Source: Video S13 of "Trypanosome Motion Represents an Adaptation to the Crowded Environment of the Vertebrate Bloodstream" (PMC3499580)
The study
The authors use high-speed microscopy, obstacle arrays and computer simulation to study how bloodstream-form African trypanosomes (Trypanosoma brucei brucei, strain 427, wild type) swim. Each cell has a single flagellum that emerges from the flagellar pocket towards the posterior (base), runs attached along the cell body and ends free at the anterior (tip).

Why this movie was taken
It is part of the description of flagellar beating in cells without confining obstacles. Two slowed-down videos are shown side by side, one trypanosome followed in each. The images look like transmitted light, without fluorescence. Arrowheads were added by the authors to follow individual waves: blue, tip-to-base; yellow, base-to-tip. Each panel has its own clock in ms, starting at 0; the last frame reads about 180 ms (left) and 229 ms (right). The exact medium and frame rate are not stated for this movie (200–1000 fps in the methods), and no scale bar is visible.

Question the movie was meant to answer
In which direction do flagellar waves travel in these cells, and how do the cell body's shape, orientation and position change meanwhile?

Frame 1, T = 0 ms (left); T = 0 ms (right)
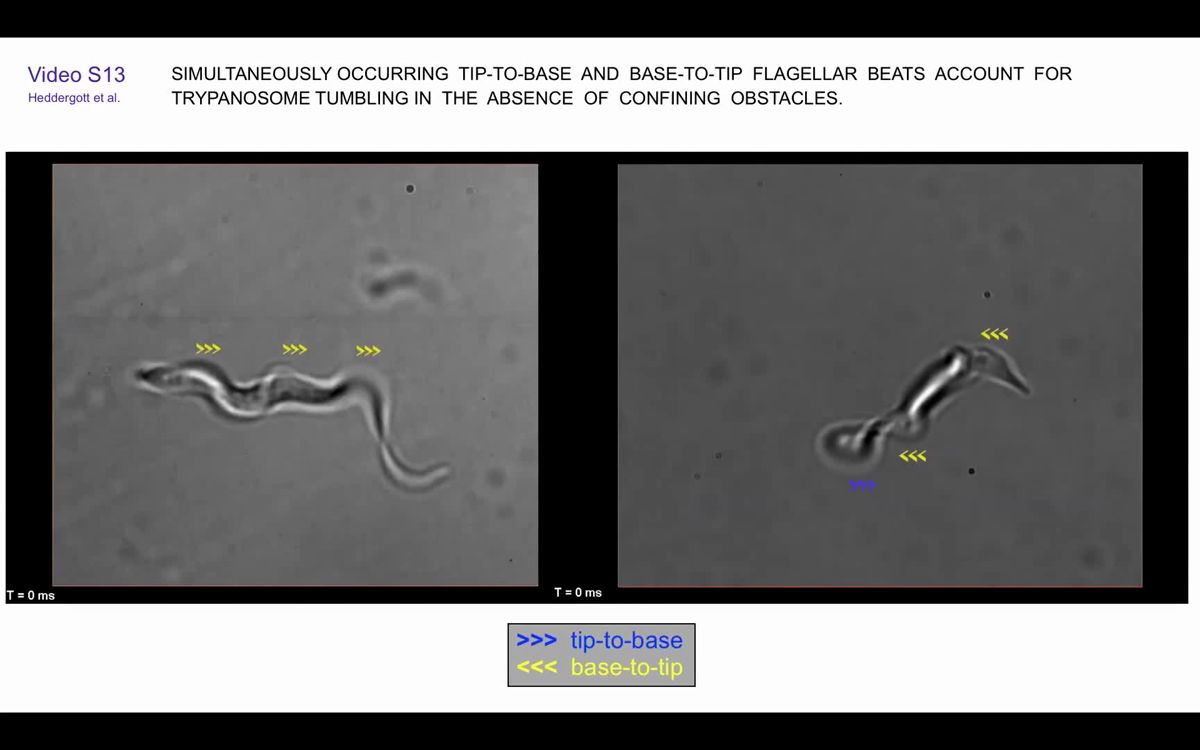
Each bloodstream trypanosome is driven by one flagellum, whose dynein motors slide axonemal microtubules to make bends. Because the flagellum is attached along most of the body, each bend also deforms the elastic subpellicular microtubule corset, so the whole cell works as the propeller. Other work shows that tip-to-base waves normally pull the cell forward, flagellar tip leading, while base-to-tip waves push it backward or reorient it. At this scale viscosity dominates and the cell cannot coast, so its path depends on which waves are running and where. The movie probes this in cells with no obstacles to push against.

At time zero both cells are already bent by waves. In the left panel, the cell is extended, with the thick body thrown into shallow undulations and the slender anterior swung sharply aside; the authors mark three bends, all base-to-tip. In the right panel, the anterior is curled into a tight hook marked tip-to-base, while two bends nearer the tapered posterior are marked base-to-tip. If so, opposing waves share one flagellum and should meet in the anterior part. A still cannot show direction, so for now this rests on the authors' arrowheads; the coming frames must show the bends moving.

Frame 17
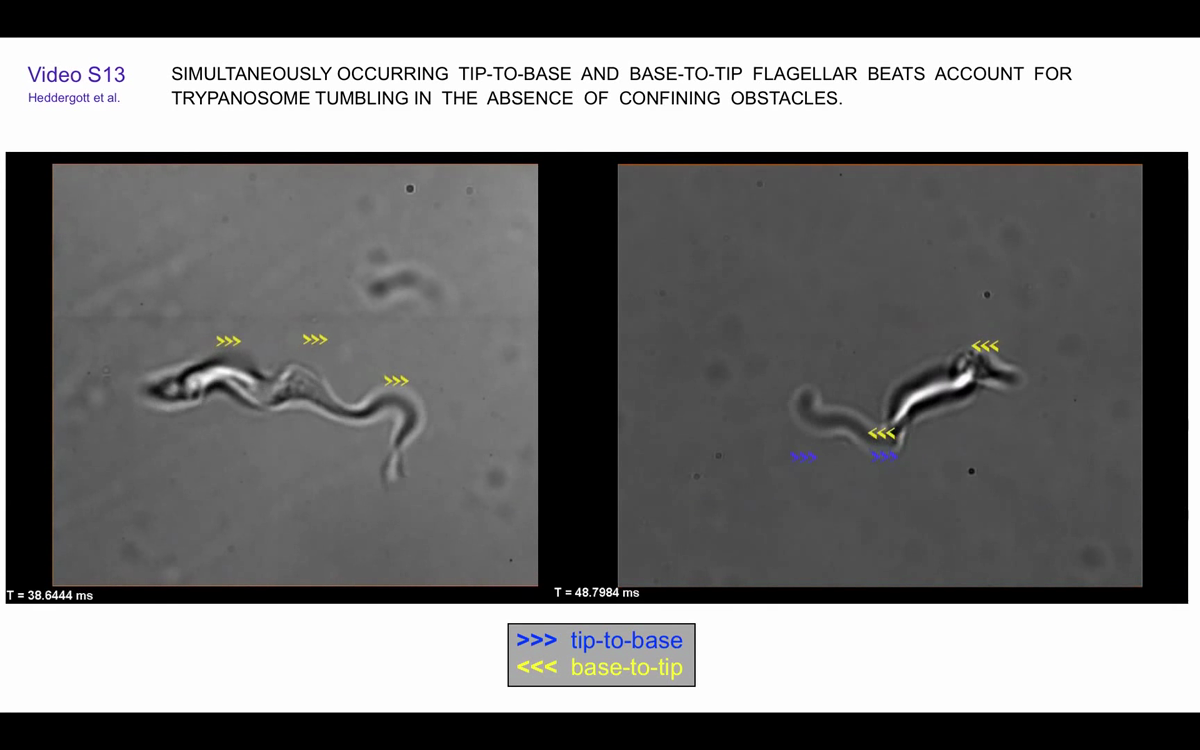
The left trypanosome is running base-to-tip waves along its whole flagellum, and the bends now show this themselves. All three crests move toward the anterior while the posterior end stays almost in place, and the leading bend uses up the segment beyond it, drawing the free tip in. The waves reshape the cell but bring almost no net travel, not even the expected backward push. Drag on the thick body and partly out-of-plane bends probably blunt the thrust.

In the right cell, opposing waves meet. The anterior hook moves baseward and its distal flagellum whips outward between about 15 and 29 ms, as expected when a bend leaves the tip behind. By 49 ms it coincides with the oncoming base-to-tip bend in one sharp kink where the slender anterior joins the thick body, and a second tip-to-base bend has formed at the tip. Two initiation sites therefore seem active at once. The mid-body tilts only slightly, and whether the waves cancel at the kink is still open.

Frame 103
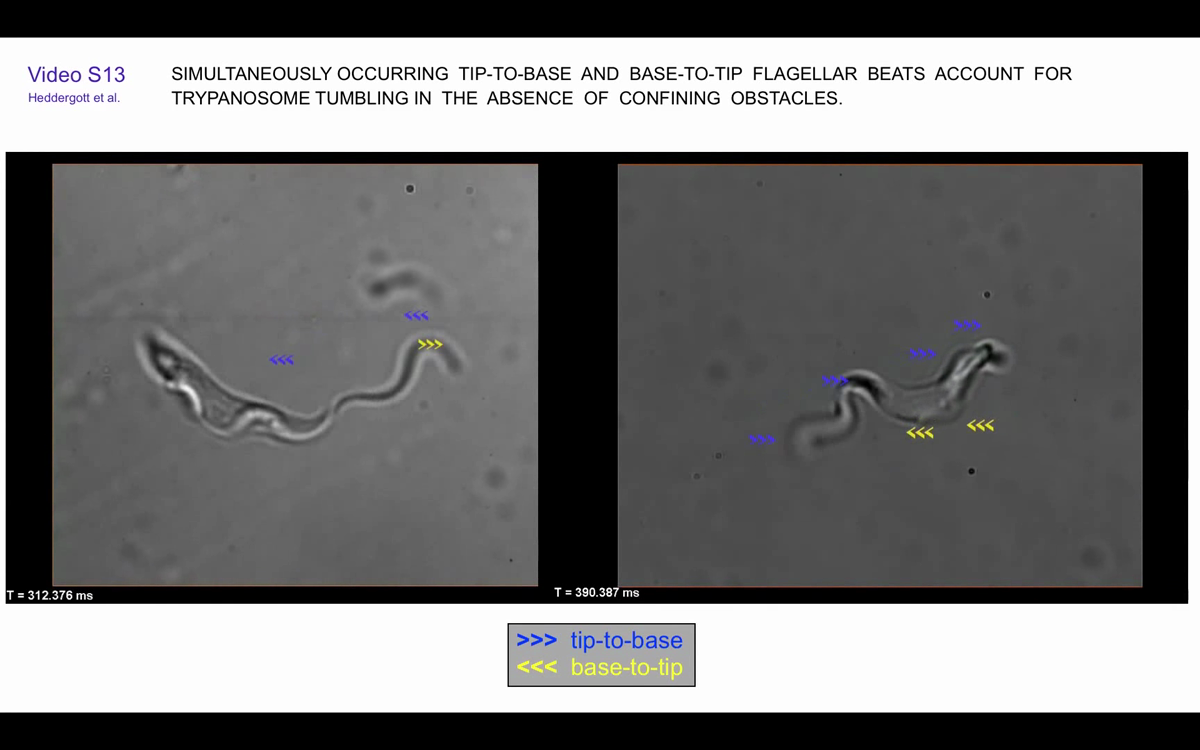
The left trypanosome now changes its wave program and turns almost on the spot. Its base-to-tip waves run out toward the tip, and at about 80 ms a new one is marked at the posterior while no tip-to-base bend is marked anywhere on the cell, so basal initiation does not need an arriving bend. Between about 129 and 174 ms the slender anterior swings from one side of the body to the other. The thick body bows and tilts while the posterior end shifts little. By about 261 ms a tip-to-base wave is marked, and at 312 ms two are marked beside a remaining base-to-tip bend near the tip. The distal flagellum has probably begun initiating bends.

In the right cell, the tip-to-base bend is tracked past the kink into the thick body by 102 ms, while the opposing wave is followed to the anterior by 156 ms. This argues against complete cancellation, though it leans on the arrowheads because the anterior is foreshortened. Later the anterior refolds into a hook and the body looks broader, suggesting rolling. Opposing waves probably offset each other's thrust: the cell reshapes and reorients, with little net travel.

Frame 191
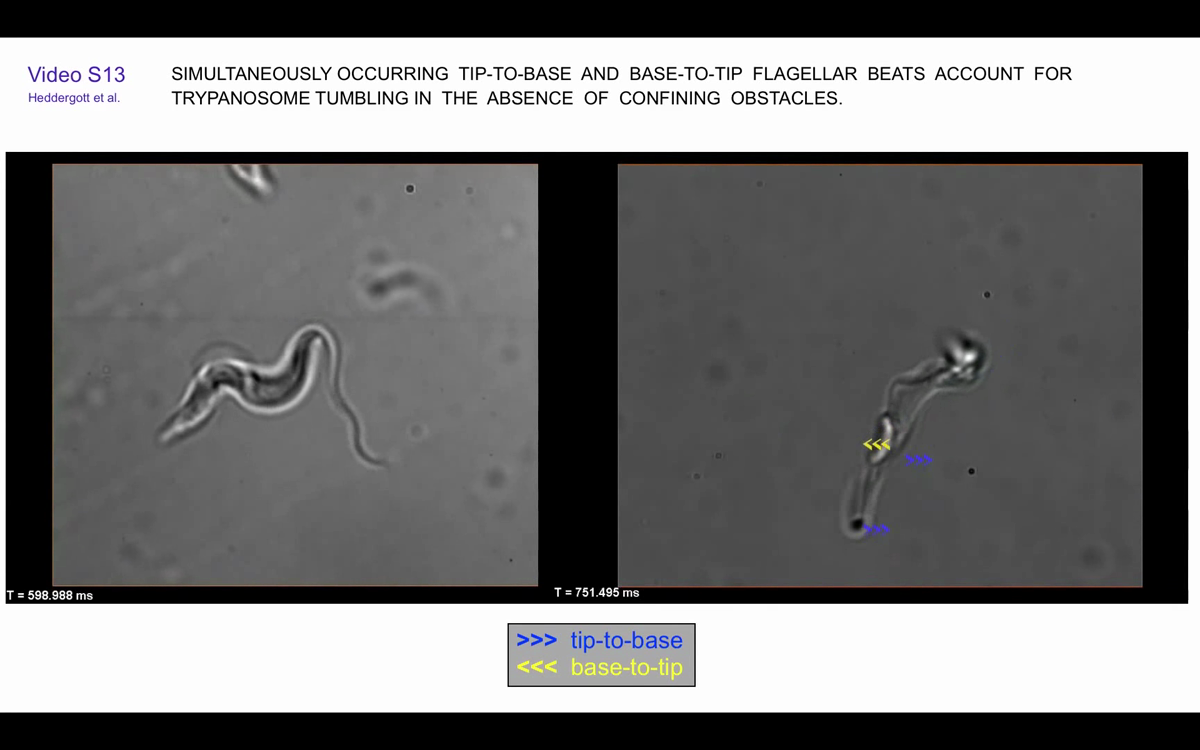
Both trypanosomes tumble: their flagella redirect the cell instead of carrying it along. In the right cell, waves in both directions still share the flagellum. Two marked tip-to-base bends pass into the thick body while base-to-tip bends advance toward the anterior, and by 629 ms opposing markers coincide near mid-body yet both types continue. The anterior loops over itself, whips open into a drooping arm by about 454 ms, recoils into a compact loop from about 480 to 575 ms, and unfolds again by 610 ms. With the posterior nearly anchored, the axis turns by somewhat more than a third of a right angle. The compact bright or dark ends suggest that parts of the cell point out of the focal plane, so it probably also rolls.

In the left cell, tip-to-base bends remain marked until about 428 ms, supporting initiation in the distal flagellum. Unmarked tip bends then recur about every 48 ms until roughly 540 ms, and each appears farther back only after it has formed at the tip, so distal beating continues. The two bends of the thick body meanwhile deepen almost in place, the cell shortens end to end, and the anterior sweeps to the opposite side as the posterior swings the other way. Off-axis drag from changing bends probably supplies the torque.

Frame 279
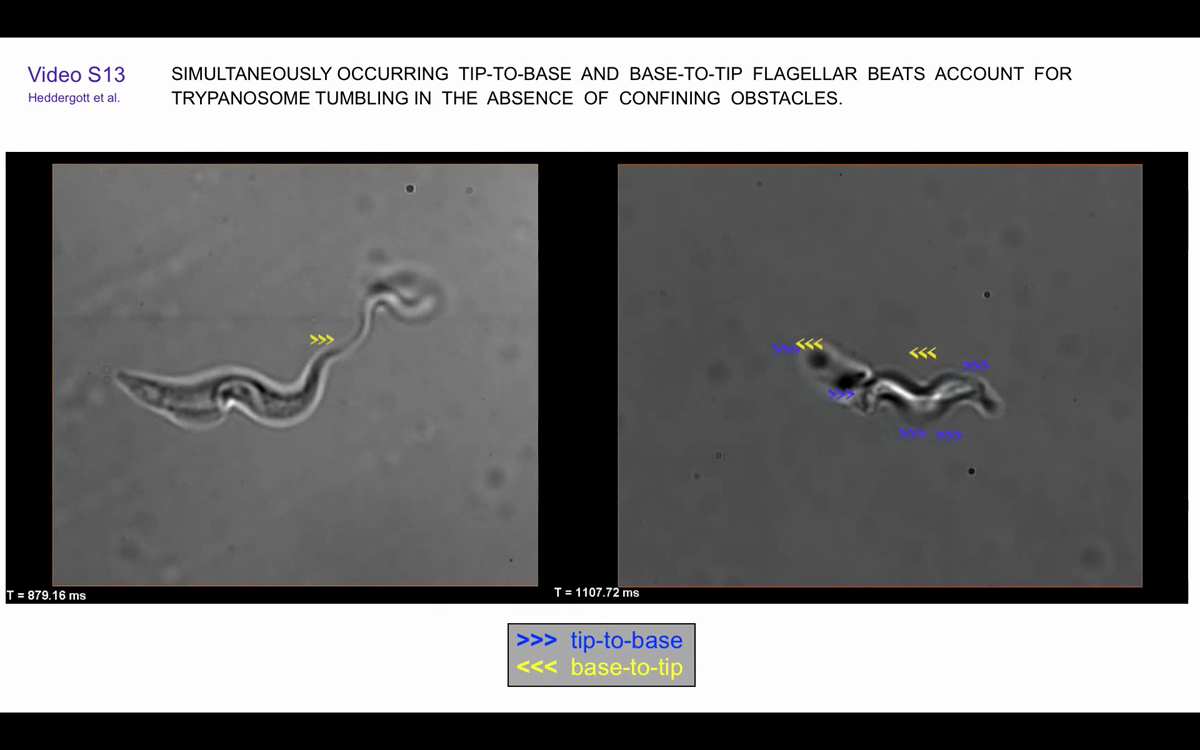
The right trypanosome makes its largest turn so far, because the slender anterior works as a lever while the body stays almost in place. The anterior points away from the posterior at 873 ms, folds sharply at its junction with the body by 927 ms, and opens out on the other side by 1054 ms. The anterior arm swings through about 100°, but the axis of the whole cell turns only about 65°, and the posterior end shifts much less. By 1108 ms the anterior looks short and blurred, so it probably tilts out of plane. Two base-to-tip and several tip-to-base bends are marked together. Folding probably exposes the anterior to sideways drag, giving torque while opposing thrusts largely offset. Some markers lie off the outline, so single-wave assignments remain the authors'.

In the left cell, base-to-tip bends are marked at about 641 and 879 ms, but both marks first appear near the body junction, so a start at the base is not shown. The first carries the anterior from one side to the other within about 60 ms. Between about 680 and 780 ms unmarked hooks then form at the free tip roughly every 45 ms and move a short way back, so the distal flagellum is still initiating beats, though these fade before reaching the thick body. The body straightens and the posterior retreats modestly, but the mid-body bends hardly shift, so this is mainly re-extension rather than backward swimming.

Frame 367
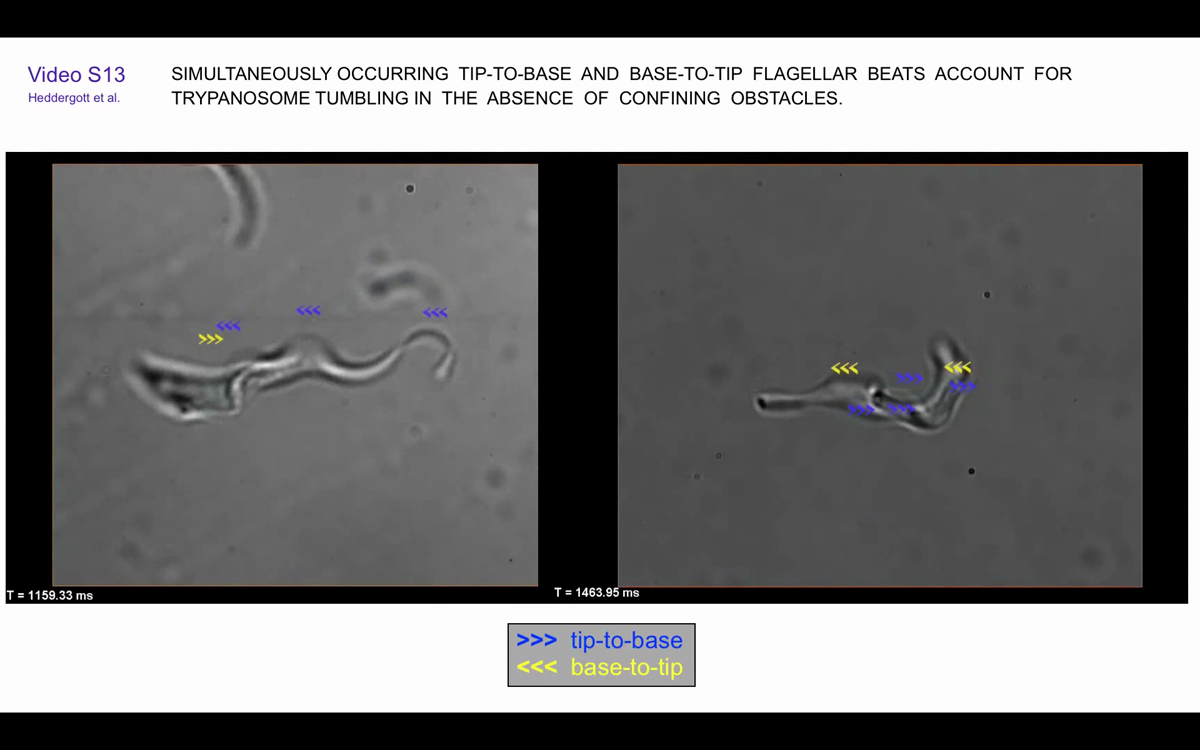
The right trypanosome turns about its mid-body, now with both ends moving. The posterior, which barely shifted before, swings up between about 1120 and 1170 ms, pauses, and from about 1290 ms rises to nearly a right angle with the mid-body, as the anterior swings down into line with it. Both ends then sweep in the same rotational sense, suggesting a net torque as well as bending, while the cell's middle hardly travels. The anterior defocuses around 1340 ms and sharpens again by 1464 ms, so the turn is probably three-dimensional. Both wave types remain marked throughout, mostly tip-to-base.

The left flagellum becomes dominated by tip-to-base waves. A base-to-tip bend runs toward the anterior until about 930 ms, then tip-to-base bends are marked from 1018 ms and number three by 1117 ms. These travel through the thick body, unlike the small tip hooks seen earlier. The raised anterior drops into line with the body, yet forward travel is slight. From about 1143 ms a base-to-tip bend is marked near the posterior, some 13 ms after the leading tip-to-base marker disappears there, while later ones are still on their way. The thick body looks broader, perhaps from rolling. A blurred arc remains separate from this anterior, so some earlier apparent distal looping may have belonged to an out-of-focus object.

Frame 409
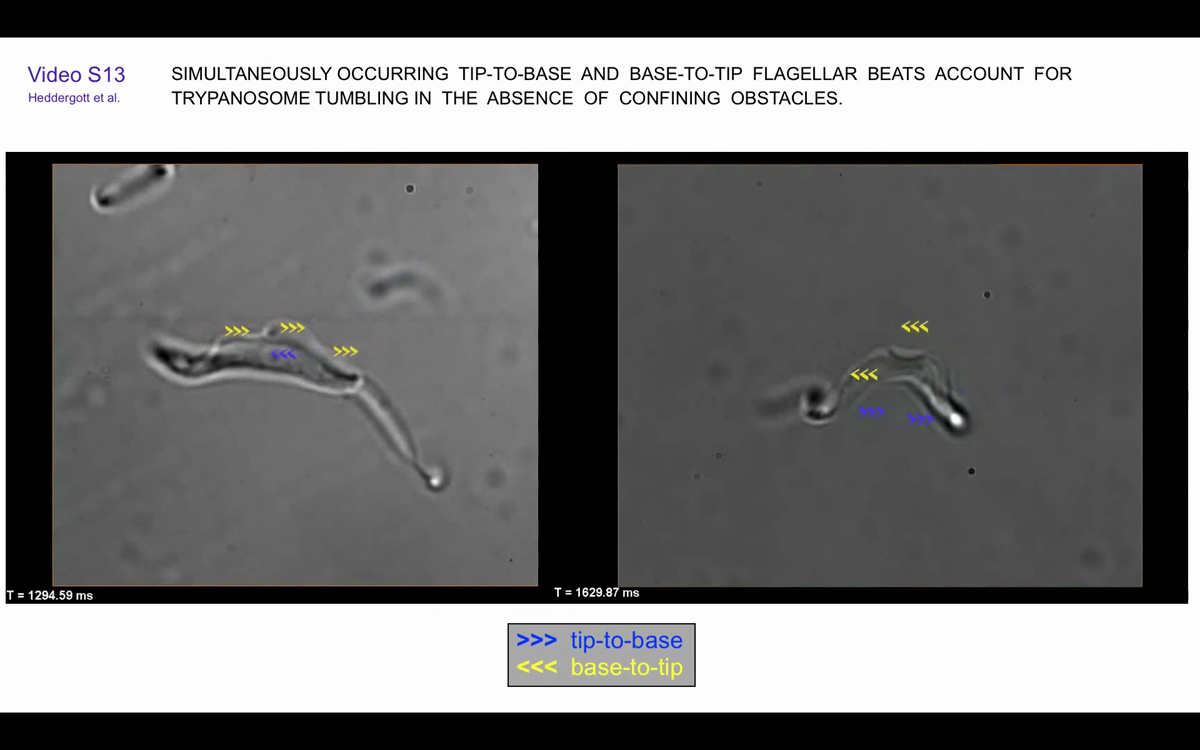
The left trypanosome runs both flagellar programs at once, and they look different. Marked tip-to-base bends start every 35-60 ms, averaging near 50 ms, and run from the slender anterior into mid-body within about 75 ms. Base-to-tip bends creep forward at roughly a third of that pace in projection and sit closer together, three in a row by 1295 ms. Opposing markers repeatedly cross and continue, again suggesting that bends survive meeting. The fast bends whip the thin anterior down, into a loop by 1211 ms, then out again, whereas the slow ones ripple along the flagellum at the body's edge and barely move the thick body, probably because it is stiffer. The cell bows, but its posterior only jitters, so net travel is negligible.

In the right cell, the posterior swings back from upright to pointing the opposite way. Its bright, foreshortened end around 1557-1600 ms suggests that it passes through the depth. This reversal weakens my earlier inference of a net torque: the turn was not sustained. The anterior meanwhile hooks and blurs, consistent with three-dimensional tumbling.

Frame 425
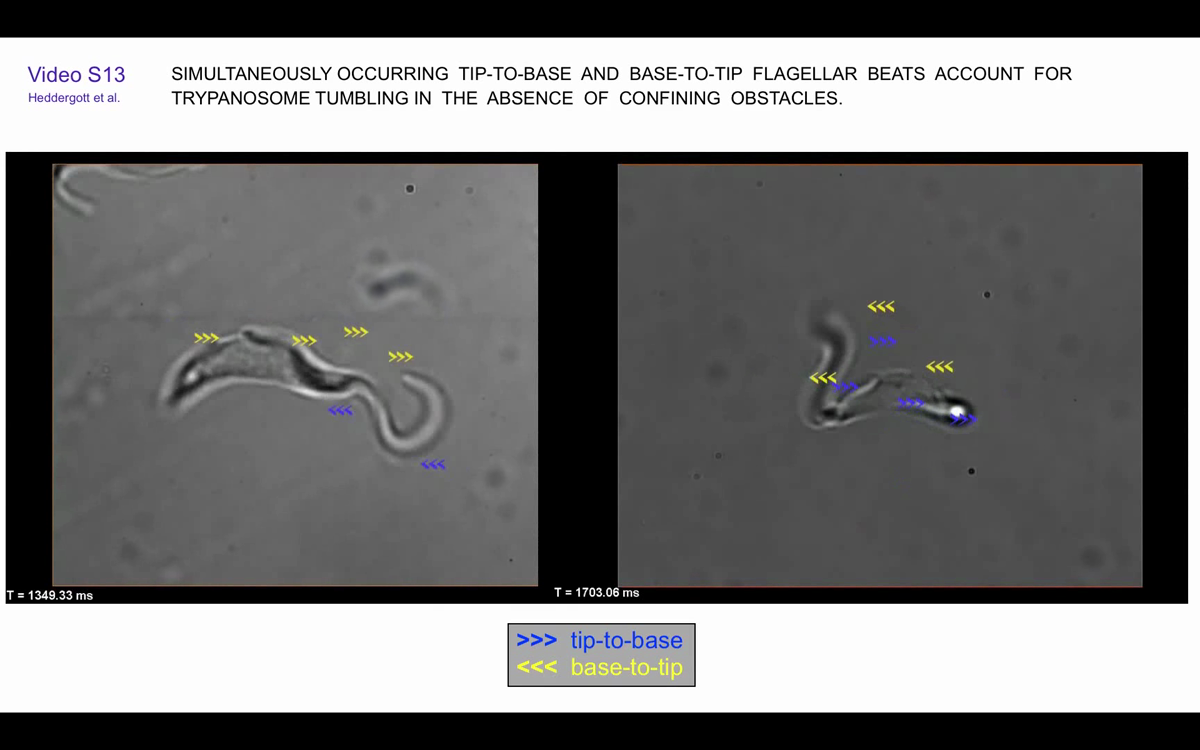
The left trypanosome now shows large tip-to-base bending in the slender anterior clearly enough to follow without the arrowheads. The anterior folds back near its free end by 1307 ms, and that fold travels to the junction with the thick body, while a second bend forms distally by about 1340 ms and deepens into a hook. This supports repeated distal initiation. An earlier tip-to-base bend is tracked to the posterior at 1324 ms; the posterior then tips downward, and a new base-to-tip bend is marked there. The arriving bend may have deflected it, but whether it triggered the next wave is a guess. The cell bows with little net travel.

In the right cell, the anterior opens, then refolds sharply and rises almost perpendicular to the body by 1703 ms, with both wave types marked. The bright posterior end barely shifts, so this is mainly folding at a hinge rather than whole-cell rotation. The blurred anterior is probably out of plane.

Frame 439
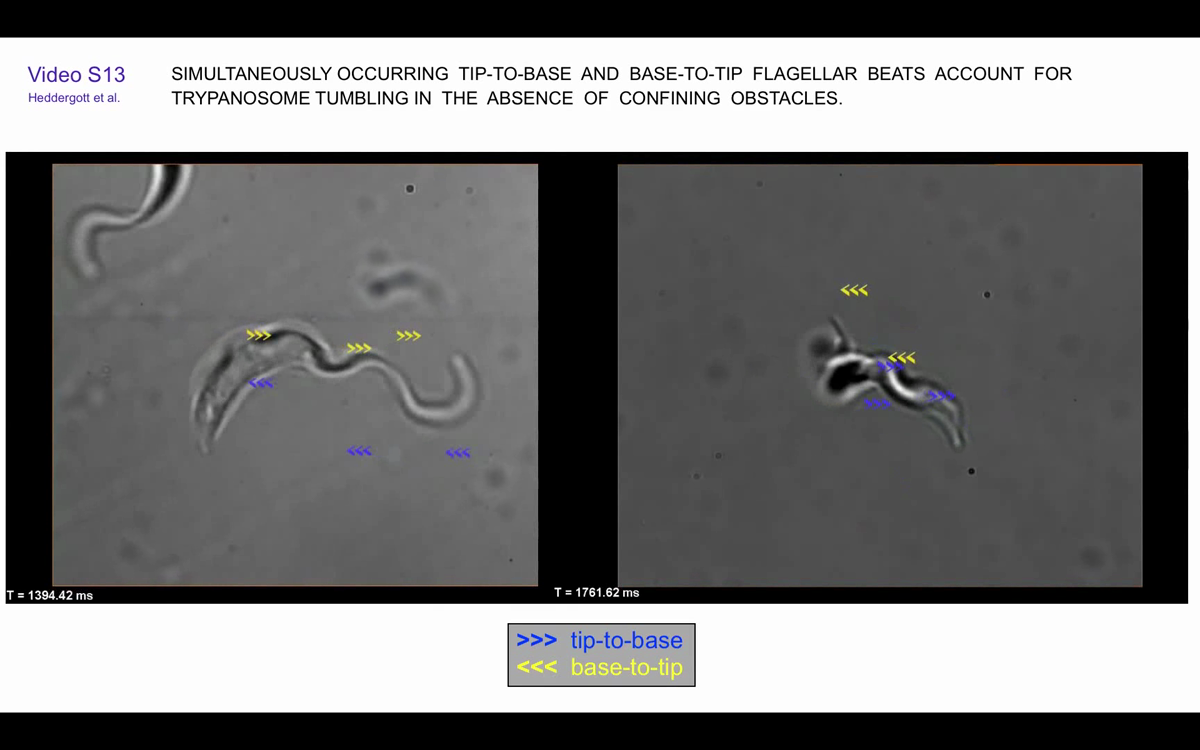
The left trypanosome's distal flagellum completes another tip-to-base beat. Its anterior hook opens as the bend moves baseward, the slender segment whips out to full extension by 1375 ms, and a new hook forms by 1394 ms. That cycle of about 45 ms matches the earlier rhythm and strengthens the case for repeated distal initiation. The preceding tip-to-base bend is marked into the thick body, which arches while its posterior swings steeply downward; base-to-tip bends still advance. The cell also shifts slightly anterior-first, so tip-to-base thrust may briefly dominate, though much of the change is bending. A neighbouring trypanosome, whose slender end has been curling in and out at the edge of the field since about 1.1 s, now reaches farther in.

In the right cell, the bright posterior spot gives way to a sharp, tapered end by 1732 ms, while the raised anterior collapses into a compact, dark mass. The cell probably pitches in depth, bringing its posterior into focus and turning its anterior along the viewing axis. Opposing markers nearly coincide at the final bend, but the foreshortened anterior prevents following either wave independently.

